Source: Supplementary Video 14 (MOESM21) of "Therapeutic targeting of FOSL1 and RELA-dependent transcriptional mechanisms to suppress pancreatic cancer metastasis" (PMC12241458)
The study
The authors ask how an inflammatory signal (TNFα, which acts through NF-κB) and a growth factor signal (EGF, which acts through MAPK) affect gene regulation and movement of human pancreatic ductal adenocarcinoma cells in culture.

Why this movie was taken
It belongs to the single-cell tracking migration assay, here in Panc1, one of several additional cell lines. Cells received TNFα and EGF together. Single panel, dark background; cells appear as grey-to-white signal whose label is not stated in the main text. Coloured outlines and trailing lines appear to be overlays from the automated cell tracking software, with colours probably only separating individual cells or tracks. For AsPC-1 cells the paper states ×10 magnification and one image every 15 min over 48 h; this file has 145 frames, which does not match exactly, so its interval is uncertain. No clock or scale bar is visible.

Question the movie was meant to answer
How do individual Panc1 cells move over time when given TNFα and EGF together?

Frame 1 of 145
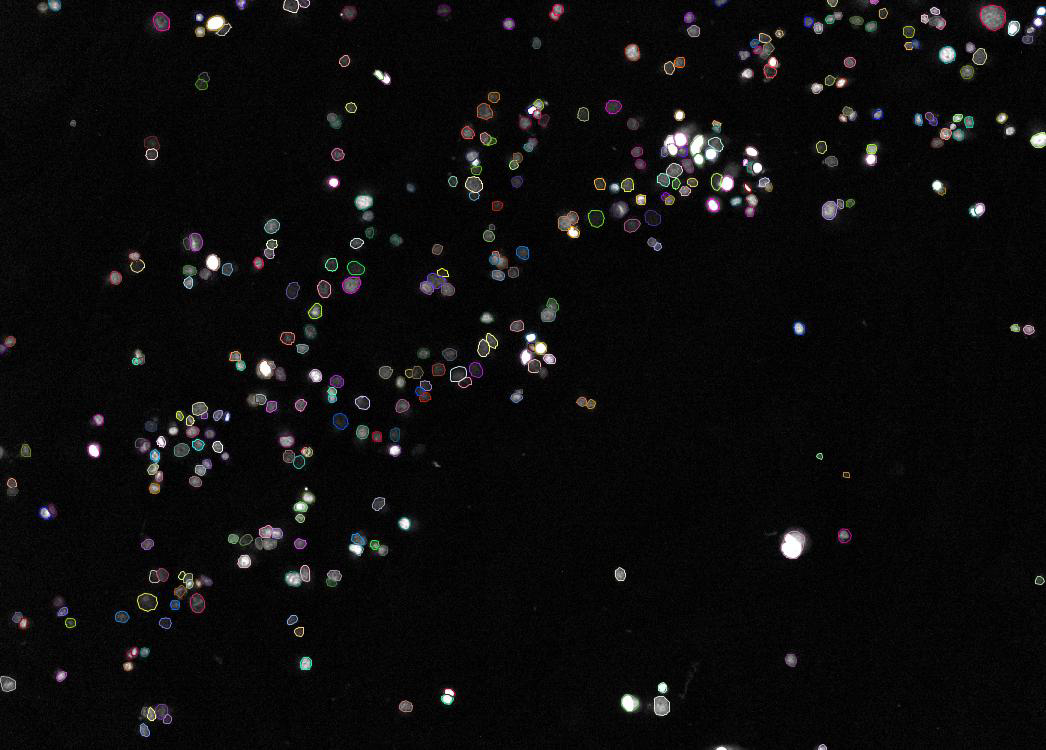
Panc1 cells, a human pancreatic ductal adenocarcinoma line, are sitting in culture as loose islands and scattered singles, with broad cell-free substrate beside them, so most have room to move. The tracked bodies are compact and round to oval with no visible protrusions, so the unstated label probably marks nuclei. If so, the movie will report displacement of the cell body and division, but not the lamellipodia and adhesions that pull the cell along.

From other work, Panc1 carries mutant KRAS and is fairly mesenchymal, so its MAPK pathway already has some basal drive. EGF acts through EGFR to raise ERK activity and actin-based protrusion within minutes, whereas TNFα releases NF-κB into the nucleus, where it changes transcription over hours. The experiment asks how individual cells move when both signals act together; any gain needs the paired vehicle movie for comparison.

At this starting point the cells show position only, with no migration history behind them. Their signal varies widely: most are dim, while a few, concentrated in the dense cluster and some isolated spots, are very bright and compact. Those could be mitotic or dying cells with condensed chromatin, piled-up cells, or simply strong label uptake or expression; their later behaviour should help separate these.

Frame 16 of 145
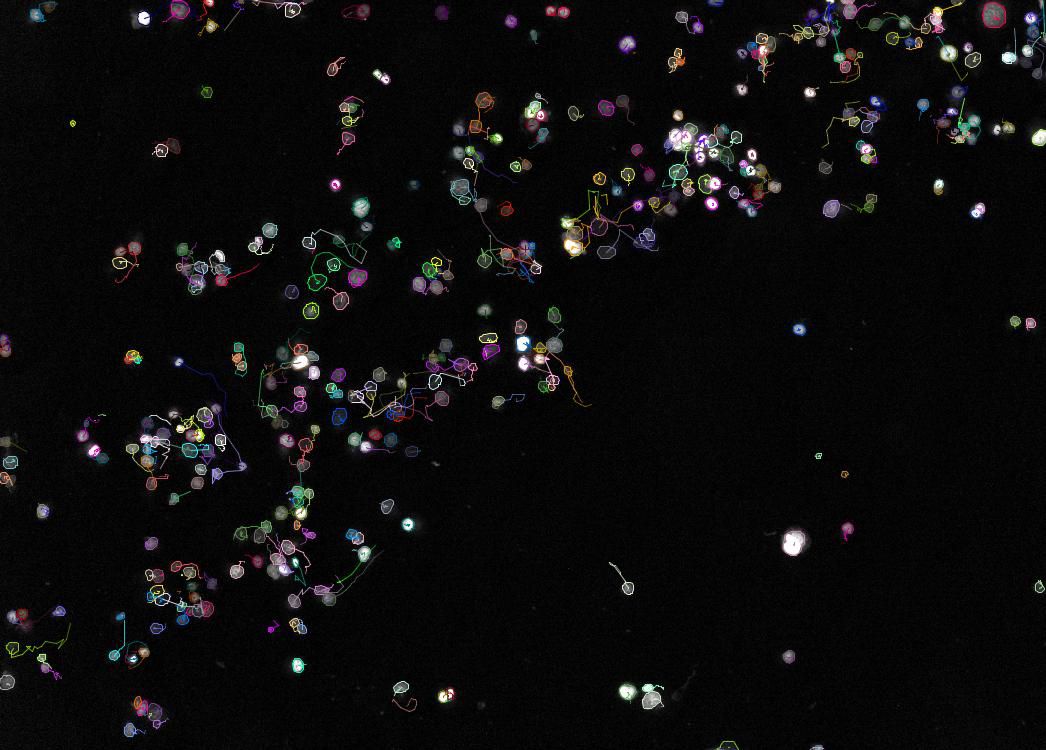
Panc1 cells are now migrating, but unevenly: many wander a few nuclear diameters while others barely leave their starting points. Paths bend and double back. One isolated cell low in the open area moves one way, pauses, then reverses past its origin, as if its front were repeatedly lost and rebuilt. With EGF bathing every cell, there is no obvious gradient to hold a direction, so ERK-driven protrusion would probably raise speed more than persistence. Cells at the island margin do not pour into the free space; two adjoining cells instead travel in file from the edge back toward a bright cluster, perhaps guided by contact. Long straight jumps within crowded groups may be tracking identity swaps.

Several very bright isolated bodies stay both bright and nearly fixed, which argues against brief mitosis and fits dying, rounded or heavily labelled cells. Either ligand could already contribute: if frames are 15-20 min apart this is several hours in, and in Panc1 TNFα moves RELA into the nucleus rapidly, with transcript changes examined at 1 and 5 h [PMC11524587]. The vehicle movie must decide.

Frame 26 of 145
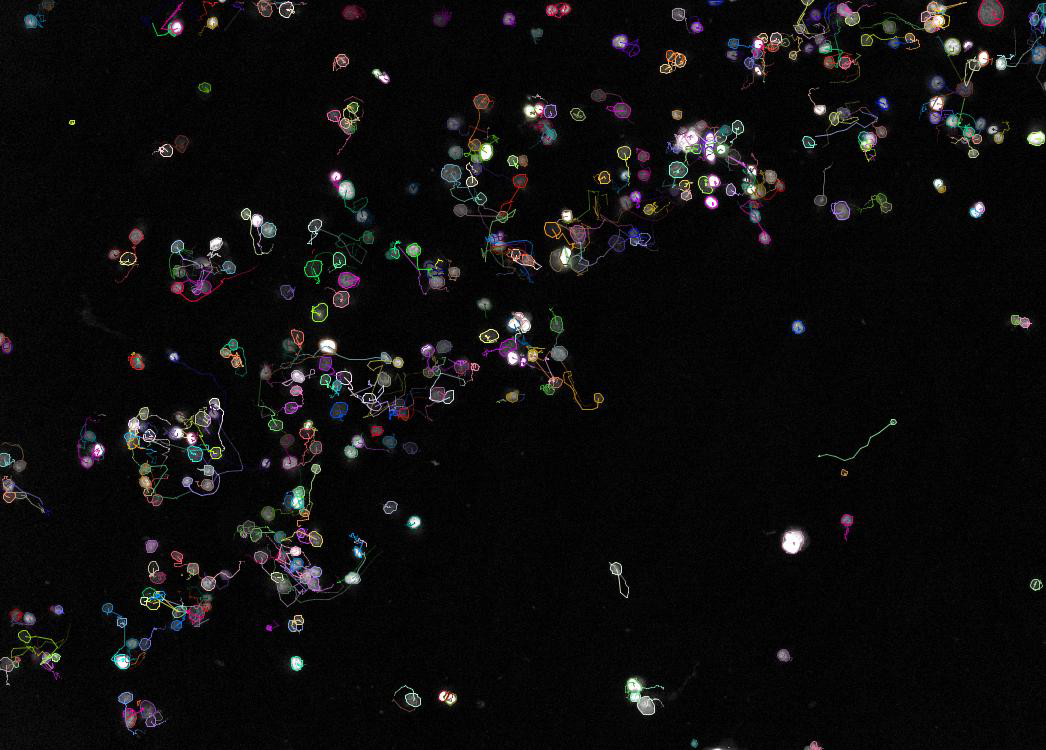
Panc1 cells keep migrating in short bouts with frequent repolarisation, without spreading as a front. I suggested contact guidance for the margin cell heading back to its cluster, but it has now reversed and moved outward again, which weakens that idea. The lone cell low in the open area has also doubled back. Such reversals would fit Rac/ERK-driven protrusion switching sides under uniform EGF, with no cue to stabilise one front, though neither activity is measured here.

The straightest run belongs to a small body in the open area, which advances steadily while its close neighbours stay put. That argues against stage drift, but it is smaller than most nuclei, so it may be a fragment carried by an unlabelled cell.

Many bright bodies remain fixed, yet one in the central-left group shifts more than a nuclear diameter while staying bright. Brightness therefore does not reliably mark immobile cells: this may be a heavily labelled live cell, or a dying one carried by neighbours.

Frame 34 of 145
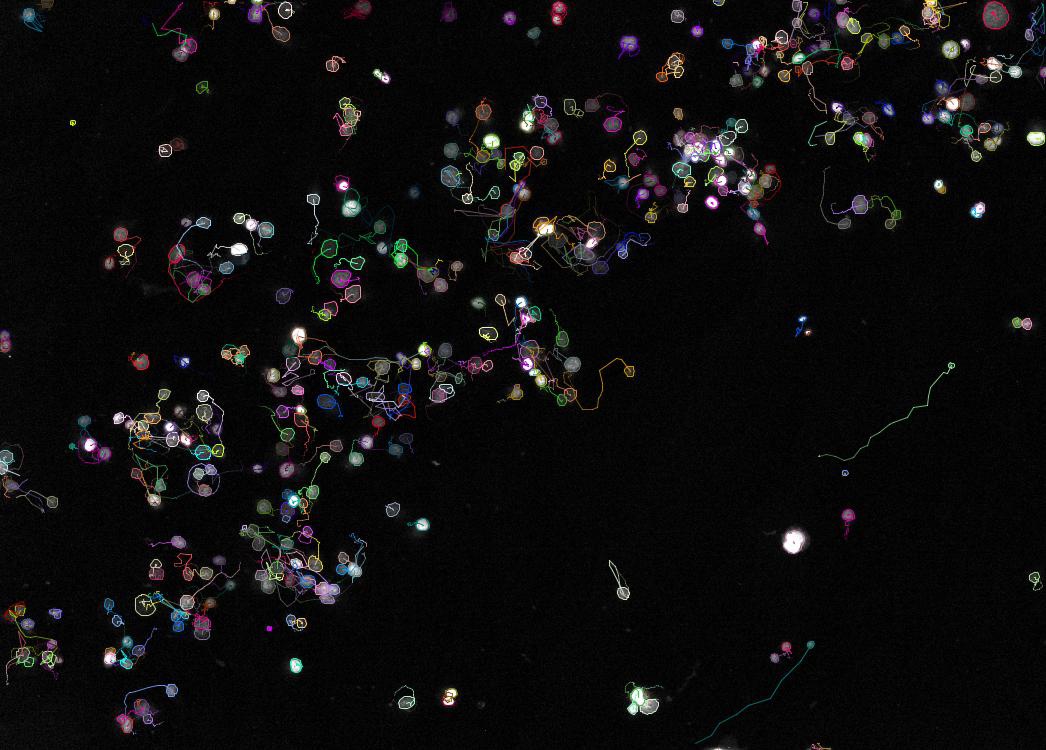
Panc1 cells are now dividing as well as migrating. One isolated nucleus low in the open area collapses in a single frame into a small, very bright plate, holds it for about three frames, and then splits into two bright bodies that move apart and re-expand into two dimmer round nuclei. A second, brighter nucleus higher in the open area condenses a few frames later and splits one frame after that, its halves separating by about a diameter. These are metaphase and anaphase, so the label almost certainly marks DNA, and cells here can complete mitosis under TNFα plus EGF.

Away from the islands, a second fast body has entered the open area and covered about a dozen nuclear diameters, nearly two per frame, roughly parallel to the earlier straight runner, which continues at about half that speed. Nearby bodies barely move. The two runners could be cells with stable front-rear polarity or loose material drifting in medium; their shared heading hints at flow, though their paths bend independently.

The margin cell now extends its path outward with turns, while the low lone cell reverses again. Short, frequently redirected bouts still dominate within the islands.

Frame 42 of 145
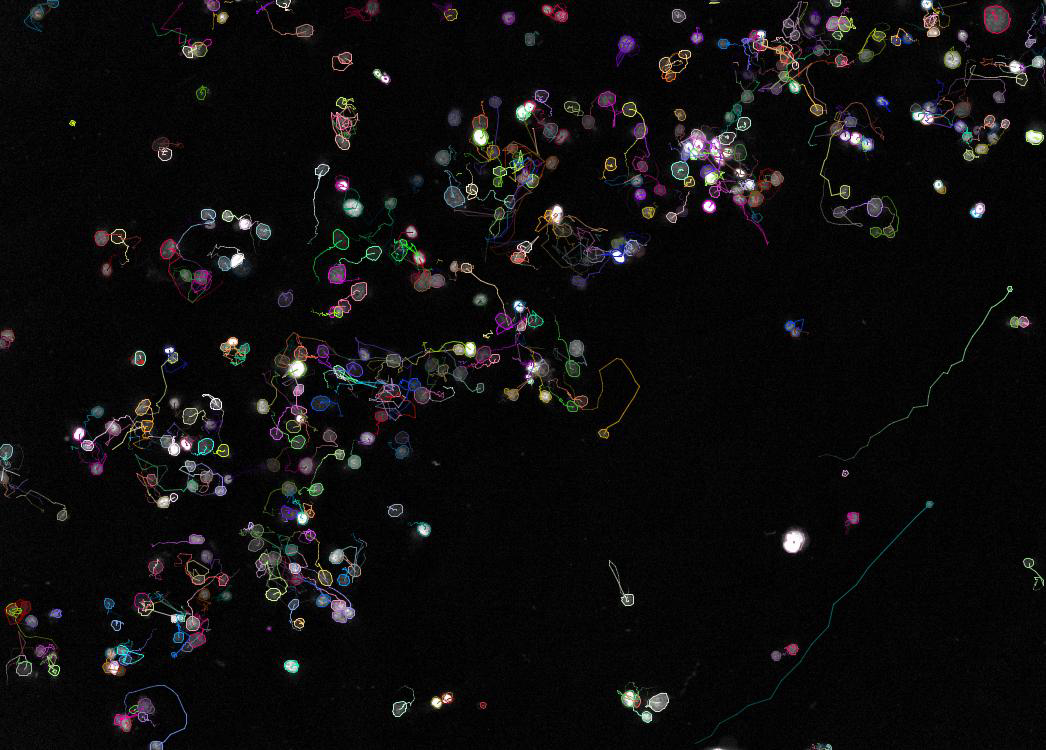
Panc1 cells keep switching between short excursions and turns, but some now hold a heading long enough to cross gaps. One nucleus leaves the central island and crosses about three nuclear diameters of open substrate toward the group above, in steps over successive frames. The margin cell instead curves back alongside its island, and another traces a similar arc around a small cluster at the lower left. Gradual turns like these suggest a front that swings sideways rather than collapsing, perhaps biased by lingering neighbour contact. The lone cell low in the open area has nearly paused.

The two open-area runners now steepen their paths to almost the same heading, the faster still covering about twice the distance. This revises my point that they bend independently and strengthens drift in flow, so they should not be counted as EGF-driven migration without caution.

Both newly divided pairs have finished mitosis: all four daughters have decondensed into dim, round nuclei. In each case the sisters stay about a diameter apart instead of migrating off, as cells re-spreading after division, and perhaps still adhering, would do.

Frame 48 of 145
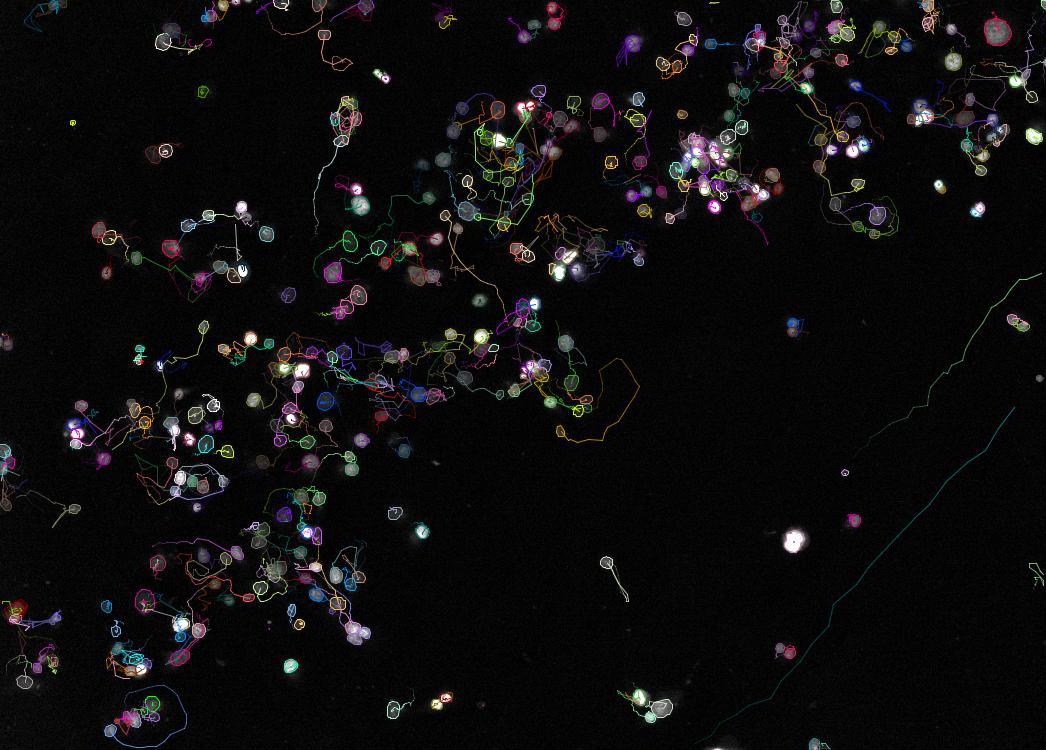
Panc1 cells are linking neighbouring groups through individual crossings while others keep circling their own islands. The nucleus that left the central island has reached the group above, and another, higher in the field, advances in small steps until it meets a small cluster. Both hold one heading across open substrate, so individual polarity can last many frames; whether cell contact or a chemical cue helps is unclear.

The margin cell passes beneath its island and turns back toward it, while the cell at the lower left nearly completes an orbit of its cluster. This continued hugging fits a front biased by neighbours. The lone low cell, without contacts, ends its pause by retracing its path, a further switch of polarity.

One very bright body in the central group shifts about two nuclear diameters without dimming, so brightness alone does not identify immobile cells.

Both open-area runners reach the edge of the field on shallow late headings; drift remains likely. The two sister pairs stay close, the lower pair beginning to turn around each other instead of separating.

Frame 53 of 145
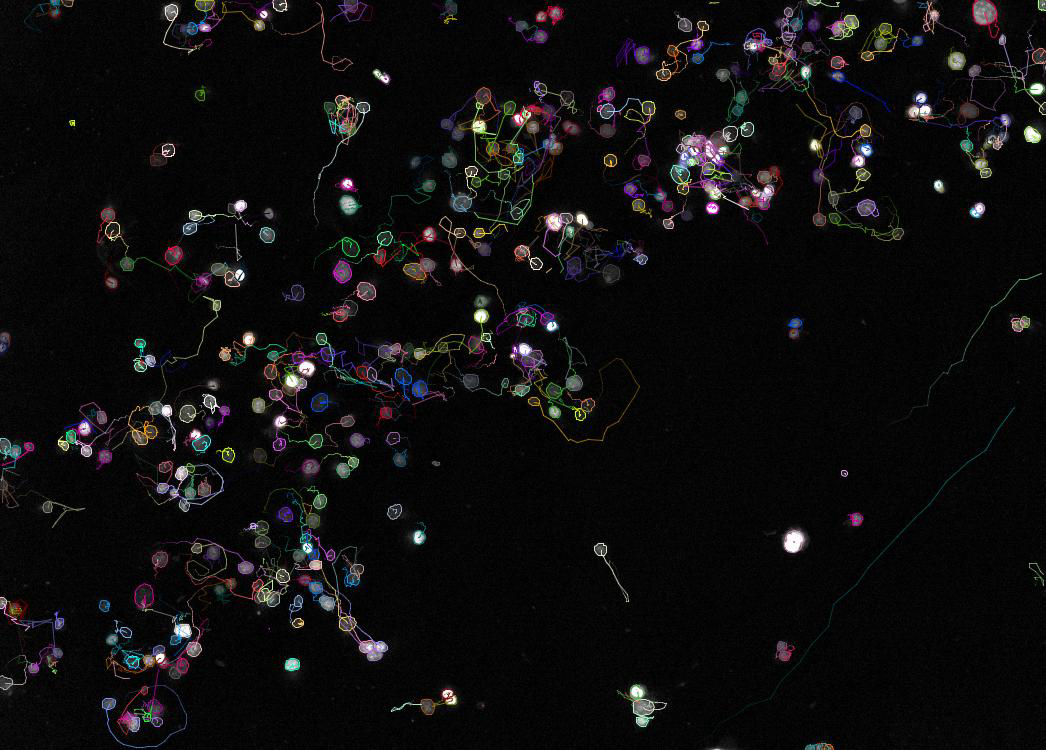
Panc1 cells keep exchanging places between islands while others crawl around cluster edges, with no collective front. The nucleus that crossed to the small upper cluster does not stop on contact: it moves up the cluster's side and stays at the margin. The margin cell completes its loop and rejoins its island from below. Both suggest that contact redirects protrusion along neighbours rather than simply switching it off, probably with adhesion keeping them close.

At the lower edge of the lower-left island, three touching nuclei advance outward together, keeping their triangular arrangement, with a fourth, dimmer nucleus following about two diameters behind. They move as one block, so they are either three tightly adhering cells or the nuclei of one multinucleated cell; without a membrane label the two cannot be separated. The lone low cell continues slowly in its last direction.

Two very bright bodies in the central group shift together about two diameters, then slow, remaining bright; live crawling and loosely attached rounded cells both remain possible.

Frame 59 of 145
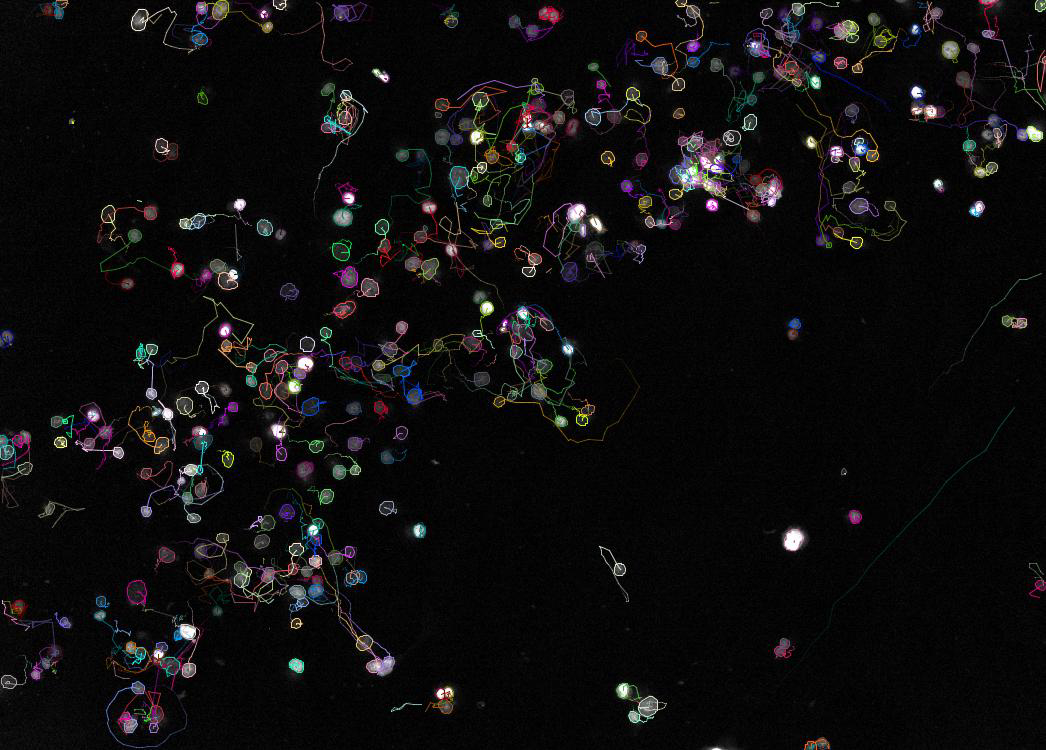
Panc1 cells keep crawling along their neighbours, and some now circle whole clusters. At the lower left, the nucleus that had nearly orbited its cluster comes over the top and closes the loop. The immigrant to the small upper cluster likewise curls round its top, and another nucleus sweeps along the upper edge of the large island beside it. This strengthens the contact-guidance idea: adhesion probably holds a cell's flank while Rac-driven protrusion continues along the free side. The margin cell did not settle after rejoining its island; it runs on beneath it for about three diameters.

The three touching nuclei leaving the lower-left island continue outward without changing their spacing, their dimmer follower still behind. Such fixed spacing over many frames makes chance alignment unlikely and favours strong adhesion or a shared cytoplasm. By contrast, the contact-free low cell pauses, then abruptly reverses in the last two frames.

Several isolated bright bodies remain fixed, so local motility, not field drift, explains these paths.

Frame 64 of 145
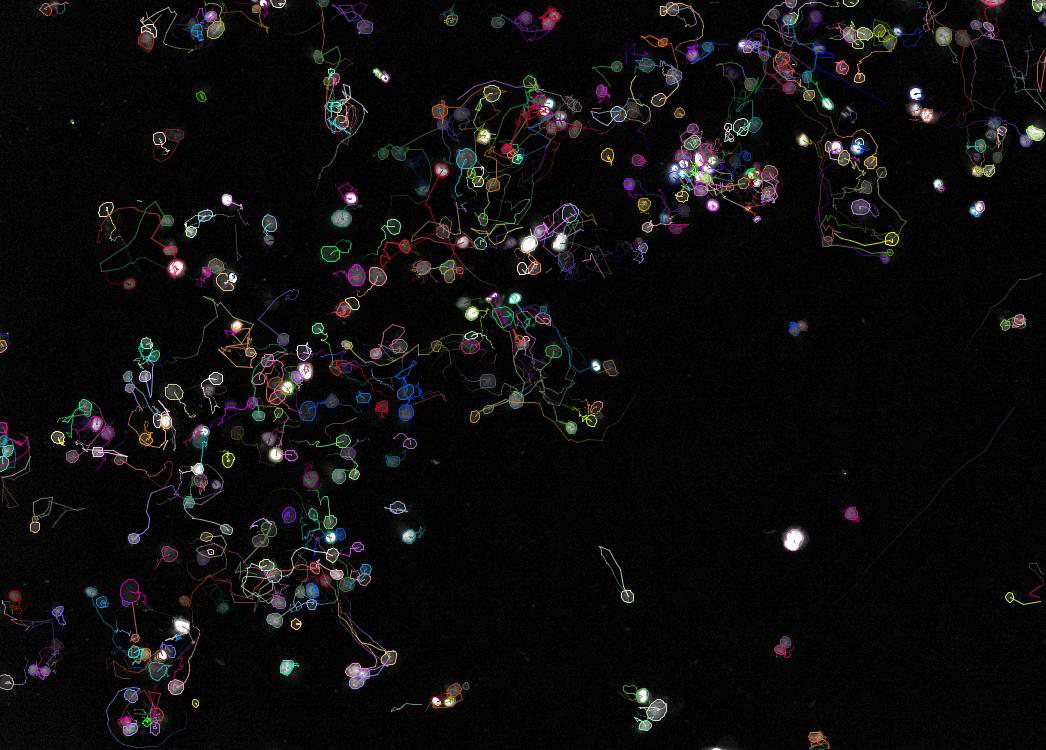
Panc1 cells keep moving individually, apart from one block that stays together. Outside the lower-left island, the three touching nuclei slow and swing sideways as a unit, while the dimmer nucleus that had followed them comes up beside them and begins to pass. The follower is therefore a separate cell with its own front, whereas the three remain in contact through the turn, as a multinucleated cell or a firmly adhering trio would.

The margin cell now heads past its island toward free substrate, so neighbour contact delays departure without preventing it. The contact-free low cell retraces almost its whole last path, again switching front and rear along one axis. Another isolated nucleus crosses a gap in two or three frames and joins the central-left group.

The very bright pair in the central group shifts together about two diameters, then slows, still bright. Beside the large upper island, a large dim nucleus breaks away and comes to rest against a smaller one already in the gap; this is a new contact, not a division.

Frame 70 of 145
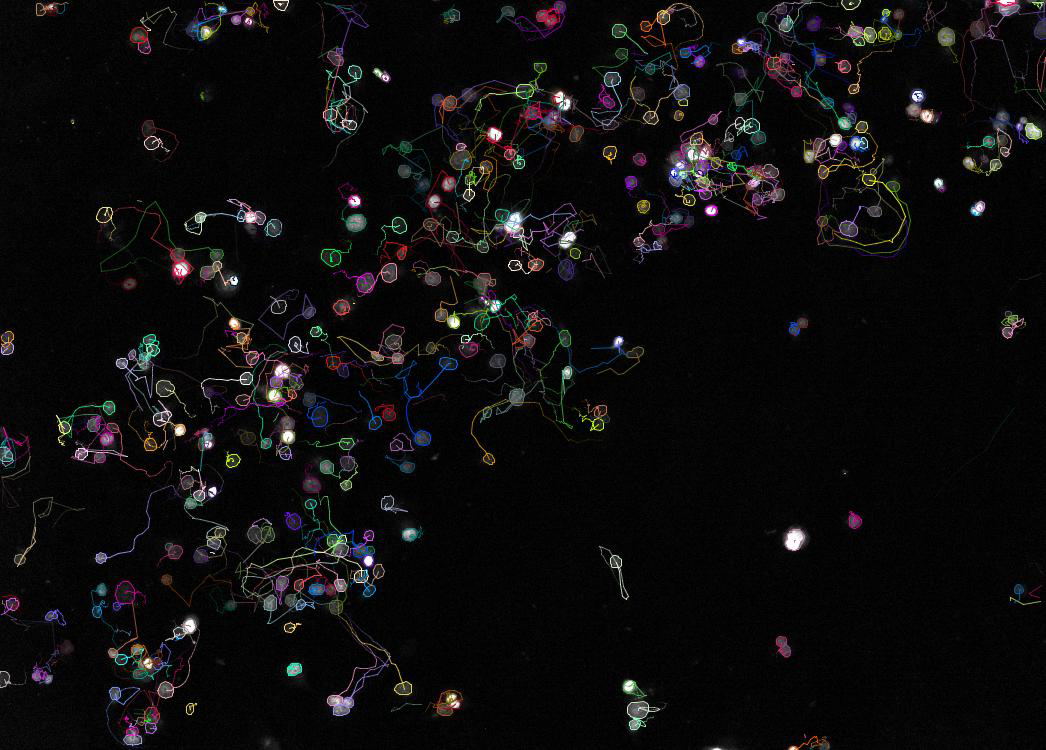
Panc1 cells keep alternating between short departures and returns, and another has divided. Below the central island, a round nucleus condenses into a small bright plate, then appears as two bright bodies while shifting about three diameters back into the island. This is a metaphase and anaphase sequence; travel during it suggests that the rounded mitotic cell was only loosely attached and was pulled or carried by neighbours.

Beside the upper right island, two nuclei travel up the same outer arc, one behind the other, curving around a large dim nucleus toward the island. Following a neighbour's flank, or a shared adhesive trail, could explain this path.

The margin cell, having run the length of its island, now turns outward into free substrate. Outside the lower-left island, the three touching nuclei move about two diameters farther out, still in contact, while their former follower takes a different heading and separates. The contact-free low cell stays nearly still, then reverses up its old path, again consistent with unstable front-rear polarity.

Between the central islands, an apparent separation of adjacent nuclei is probably an identity swap, since a nucleus already lay near the new endpoint.

